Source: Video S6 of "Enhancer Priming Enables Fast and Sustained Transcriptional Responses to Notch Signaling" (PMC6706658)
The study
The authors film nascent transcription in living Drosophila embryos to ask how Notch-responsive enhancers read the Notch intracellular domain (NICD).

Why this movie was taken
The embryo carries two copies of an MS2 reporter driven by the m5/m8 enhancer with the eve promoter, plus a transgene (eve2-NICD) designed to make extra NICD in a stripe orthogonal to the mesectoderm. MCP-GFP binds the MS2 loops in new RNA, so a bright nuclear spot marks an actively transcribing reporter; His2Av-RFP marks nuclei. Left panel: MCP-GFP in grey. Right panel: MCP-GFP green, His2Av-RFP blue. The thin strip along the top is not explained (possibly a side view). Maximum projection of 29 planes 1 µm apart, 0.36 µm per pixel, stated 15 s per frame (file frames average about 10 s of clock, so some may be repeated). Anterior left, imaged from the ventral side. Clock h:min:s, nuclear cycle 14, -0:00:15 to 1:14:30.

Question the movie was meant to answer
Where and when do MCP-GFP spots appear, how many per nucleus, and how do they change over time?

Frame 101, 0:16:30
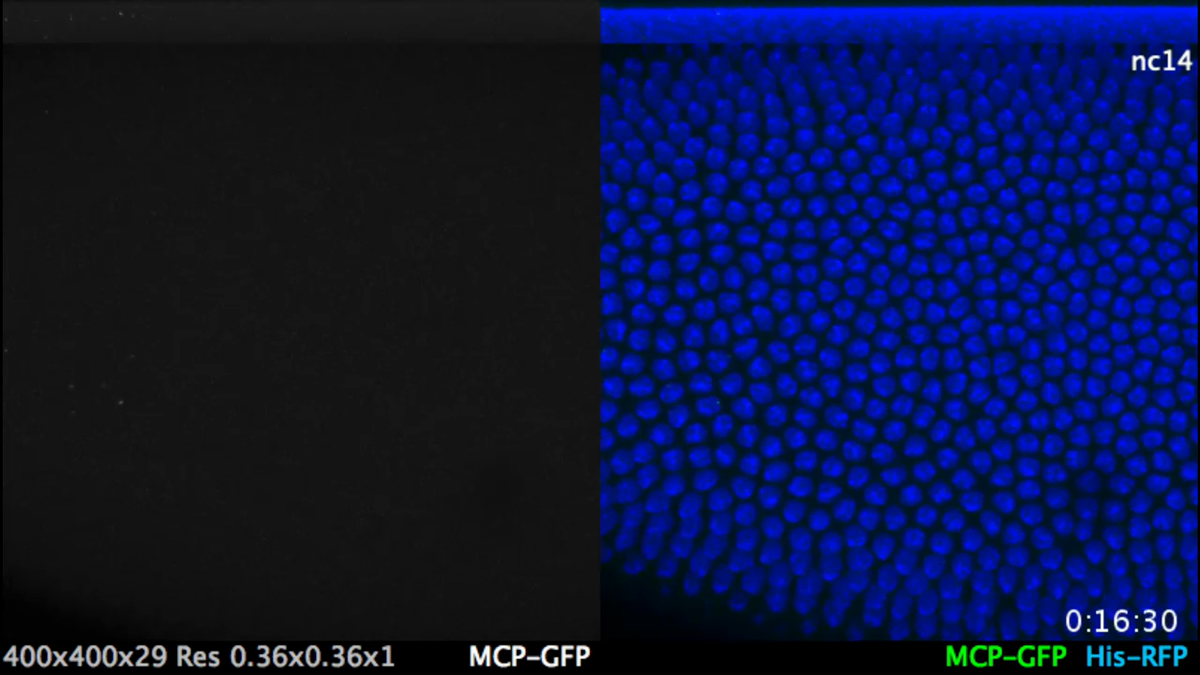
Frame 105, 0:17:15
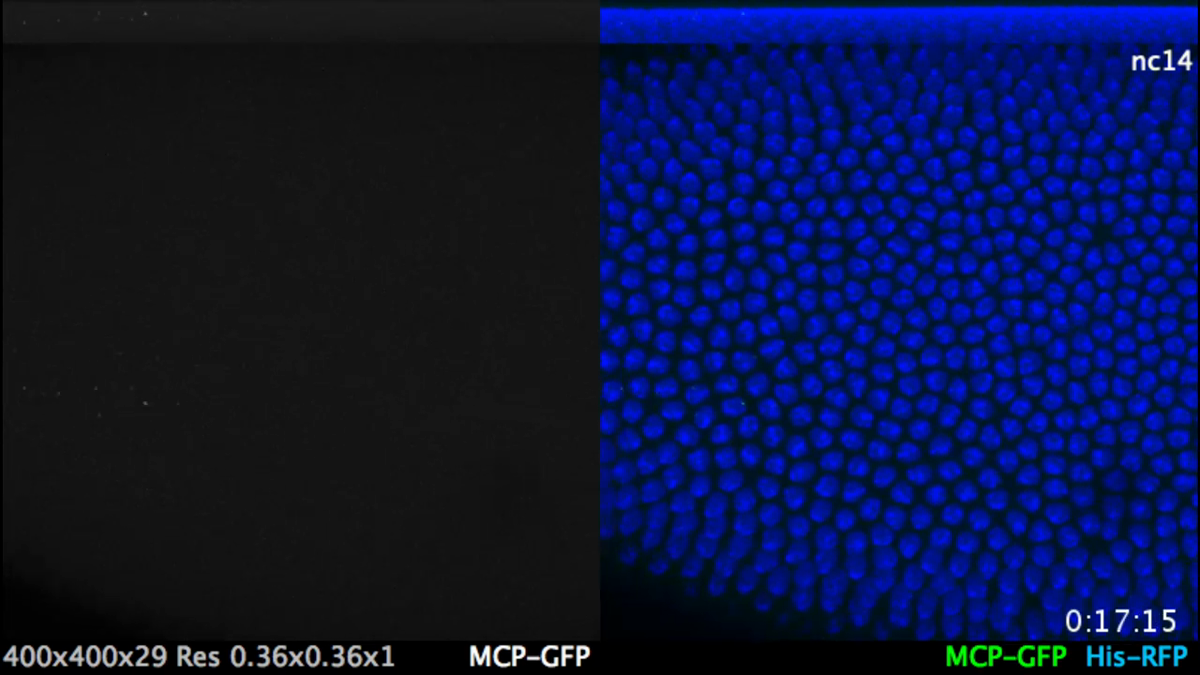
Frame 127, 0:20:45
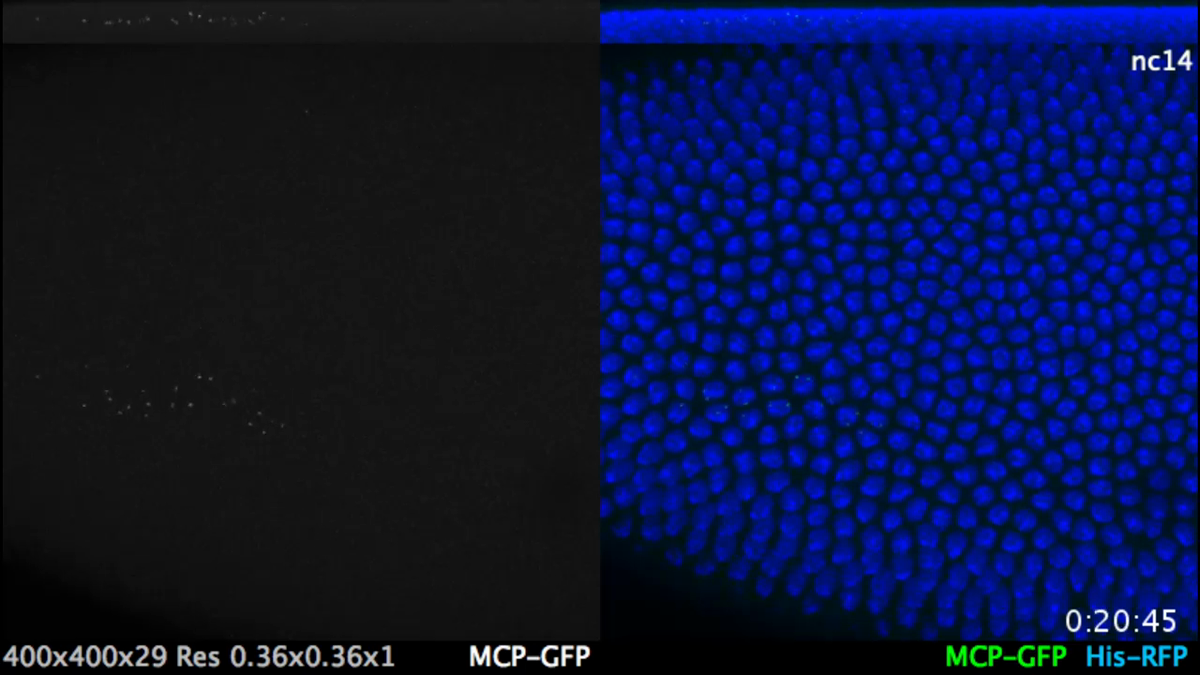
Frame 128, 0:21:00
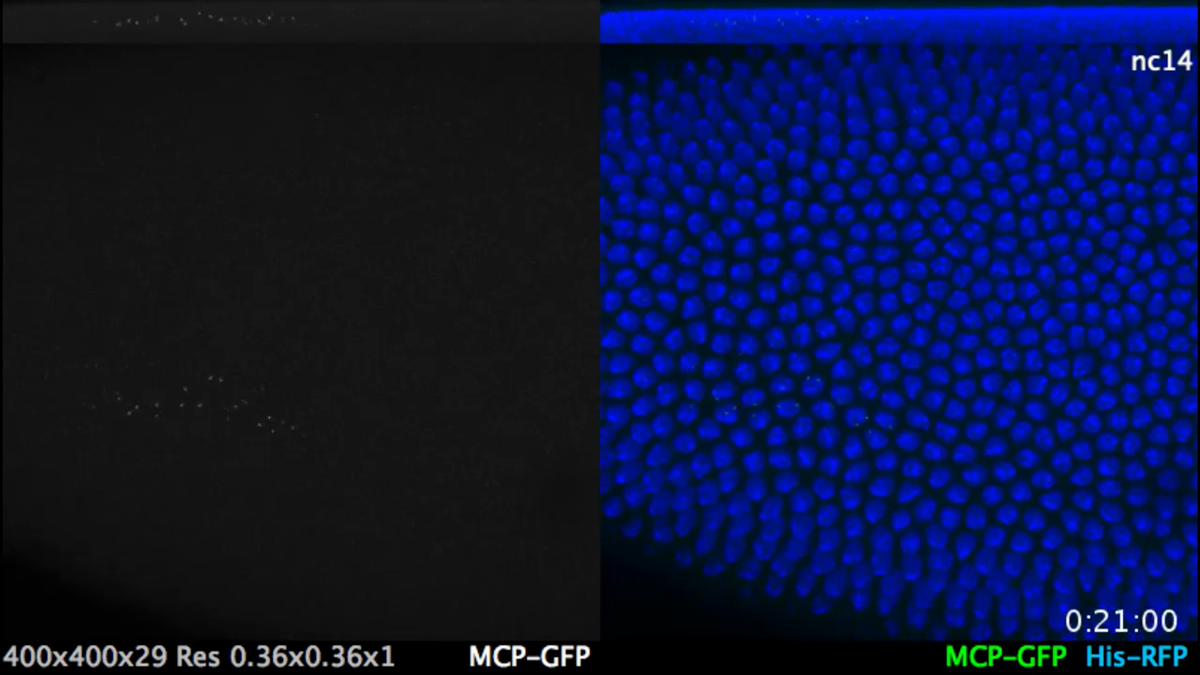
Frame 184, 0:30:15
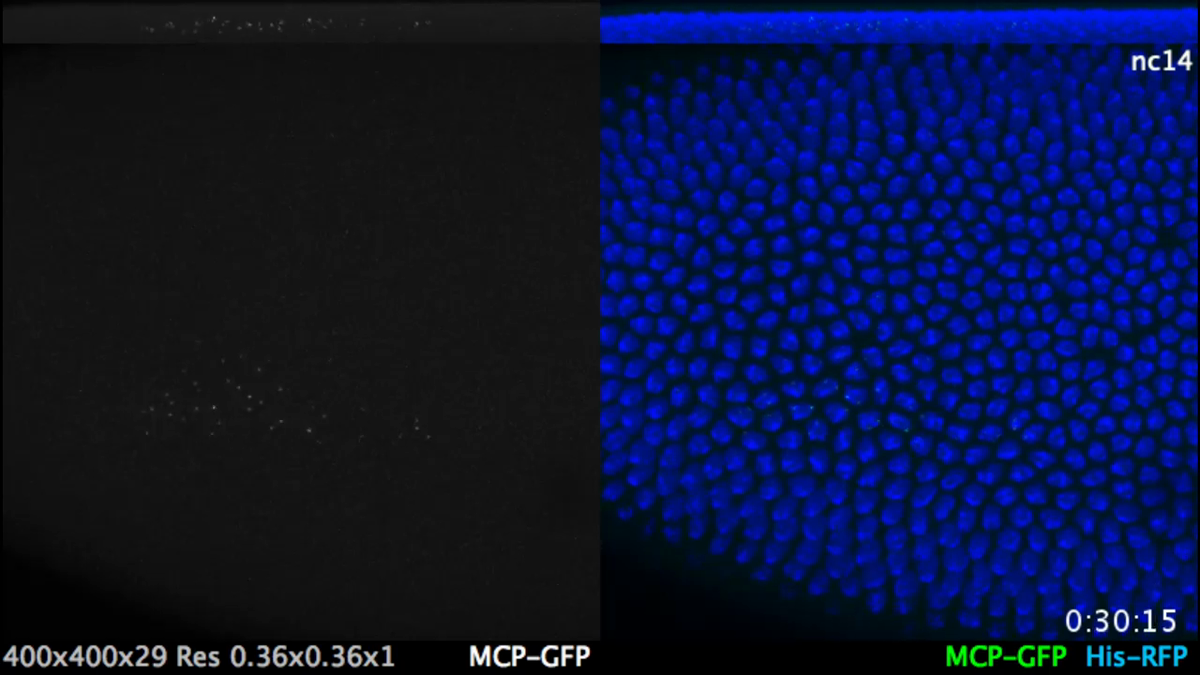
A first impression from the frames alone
A crosswise NICD source is read out first along the mesectodermal line, and sideways only about ten minutes later. Seen: the first MCP-GFP spots (about 0:16-0:21) form a ragged head-to-tail band one to two nuclei wide. The active group widens into neuroectoderm mainly at 0:25-0:34. Inference: if eve2-NICD supplied NICD evenly across the axis, the mesectodermal line was already set apart before ligand-driven Notch normally turns m5/m8 on. Either Dorsal/Twist sets how soon a given NICD dose is read, or weak endogenous NICD adds to the transgenic dose along the line. These are different models of enhancer timing.

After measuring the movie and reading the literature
Midline-first response to added Notch, already plotted
In one fly embryo given extra active Notch, a Notch-responsive reporter switches on along the future midline several minutes before it does in cells two to three rows to the side, but a sister embryo shows no such order, and the authors already plot onset by region and link readiness to the factors Dorsal and Twist.

The limits first. One embryo of this genotype is available, NICD was not imaged, and the order did not repeat in either of the other two eve2-NICD embryos (0 of 2). The movie shows an order, not a cause.

The embryo makes extra active Notch, NICD, in a stripe across the mesectoderm. Within that stripe, 8 of 9 nuclei on the mesectodermal line switch on m5/m8 by 24 min of cycle 14, against 6 of 31 in the dorsolateral rows. Median onset is 18.8 min on the line, then 24.1, 24.1, 31.6 and 34.2 going outwards. The delay of the second and third rows, 9 to 17 min depending on settings, is secure when inactive nuclei count as late; among active nuclei alone it fails at the strictest setting, where few remain. The delay of the first row, 1 to 7 min, is not secure in four of nine settings. Dimmer dorsal spots may add minutes, and a cruder flat ruler had put the second row first.

The posterior mesectoderm outside the stripe starts no earlier than 26.6 min (12 of 24 on), so the early band precedes the ligand-driven response there. Two anterior nuclei start at 19-20 min, so that edge is less clean.

In Video S3, with one reporter copy, 9 of 9 line nuclei and 19 of 24 in the next three rows are on by 24 min, with no trend by row (rho 0.14, p 0.41). Harsher detection does not create one. In S4, with sim, neuroectoderm is not later. S5 is the same two embryos.

The reader's first model, Dorsal/Twist setting how soon NICD is read, is what the paper proposes. Mutating their sites delays m5/m8 onset with added NICD, though scored in the mesectoderm, not sideways. The second, added endogenous NICD, is weakened by a later paper: Notch knockdown leaves the mesectodermal profile in the stripe unchanged, without testing neuroectoderm onset. I infer priming, exposed where NICD is near threshold. Consistent with that, doubling NICD leaves mesectodermal onset alone but raises dorsal activity. An uneven source or a copy-number effect remains possible.

Supplementary Fig. S2D plots onset by region in exactly this genotype: mesectoderm about 15-30 min, neuroectoderm 14 to nearly 60, dorsal ectoderm mostly later, with the earliest neuroectoderm overlapping mesectoderm. The nearest known work is therefore the source itself. Only the row-level numbers, from one embryo, and the absence of lag in S3 are added.

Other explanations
1. Endogenous NICD adds along the line (about 10%). For: the MSE is where ligand signalling occurs; two anterior flank nuclei are on at 19-20 min here and five of twelve at 17-21 min in S3, though these may lie in the eve2 edge. Against: posterior flank nuclei begin at 26.6 min or later (0 of 12 earlier); with Notch RNAi, MSE nuclei in the eve2-NICD stripe keep the same profile and expression outside the stripe is lost (eLife 2022). Not tested there: NE onset; profiles were aligned to invagination.
2. Uneven or moving NICD source (about 15%). For: the first spots are anterior; the NE group sits further back; S3 differs. Against: the order holds in both halves. Untested: no NICD stain.
3. Reporter copy number, allele or MCP-GFP competition (about 10%). For: the lagging embryo has two copies, S3 one. Against: Fig. S2D, same two-copy genotype, has NE nuclei on as early as about 14 min. Untested: no matched pair.
4. Detection, dim dorsal spots seen late (about 5%). Against: raising the S3 threshold to 10 or 12 gives no lag for rows 1-3 (-1.1 to 0.5 min, all p above 0.2); the lag here survives a threshold of 4. It can still inflate minutes.

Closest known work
Nearest: PMC6706658 (source, opened): same genotype, onset by region plotted (Fig. S2D), Dorsal/Twist priming proposed and tested in the MSE. Differs only in not resolving single rows.
PMC9183233 (passages opened): m5/m8 with eve2-NICD and Notch RNAi; MSE profile unchanged. Addresses the endogenous-NICD rival; not row order.
PMC8543148 (passages opened): normal onset limited by lateral membrane growth, bypassed by ectopic NICD; not row order.
PMC8722393 (passages opened): onset of the Dorsal target T48 spreads from ventral to lateral; same principle, no NICD.
Left as new: only the per-row numbers in one embryo and the lack of lag in S3.
Cowden and Levine 2002 and Zinzen 2006 seen only as citations.

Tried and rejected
A flat horizontal border made the second row look earliest; replaced by a fitted curve. The result thus depends on where the line is drawn, though adding the row below to the MSE keeps the order. A clear lag of the first row alone was dropped: not significant in four of nine settings. The claim that all MSE nuclei outside the stripe are silent until about 33 min was dropped: 33 is a median, and some anterior ones start at 19-20. S5 as a third replicate was rejected by image correlation. Frame differencing for repeated frames was uninformative because compression makes most differences tiny. S4 row order rests on a hand-placed line.

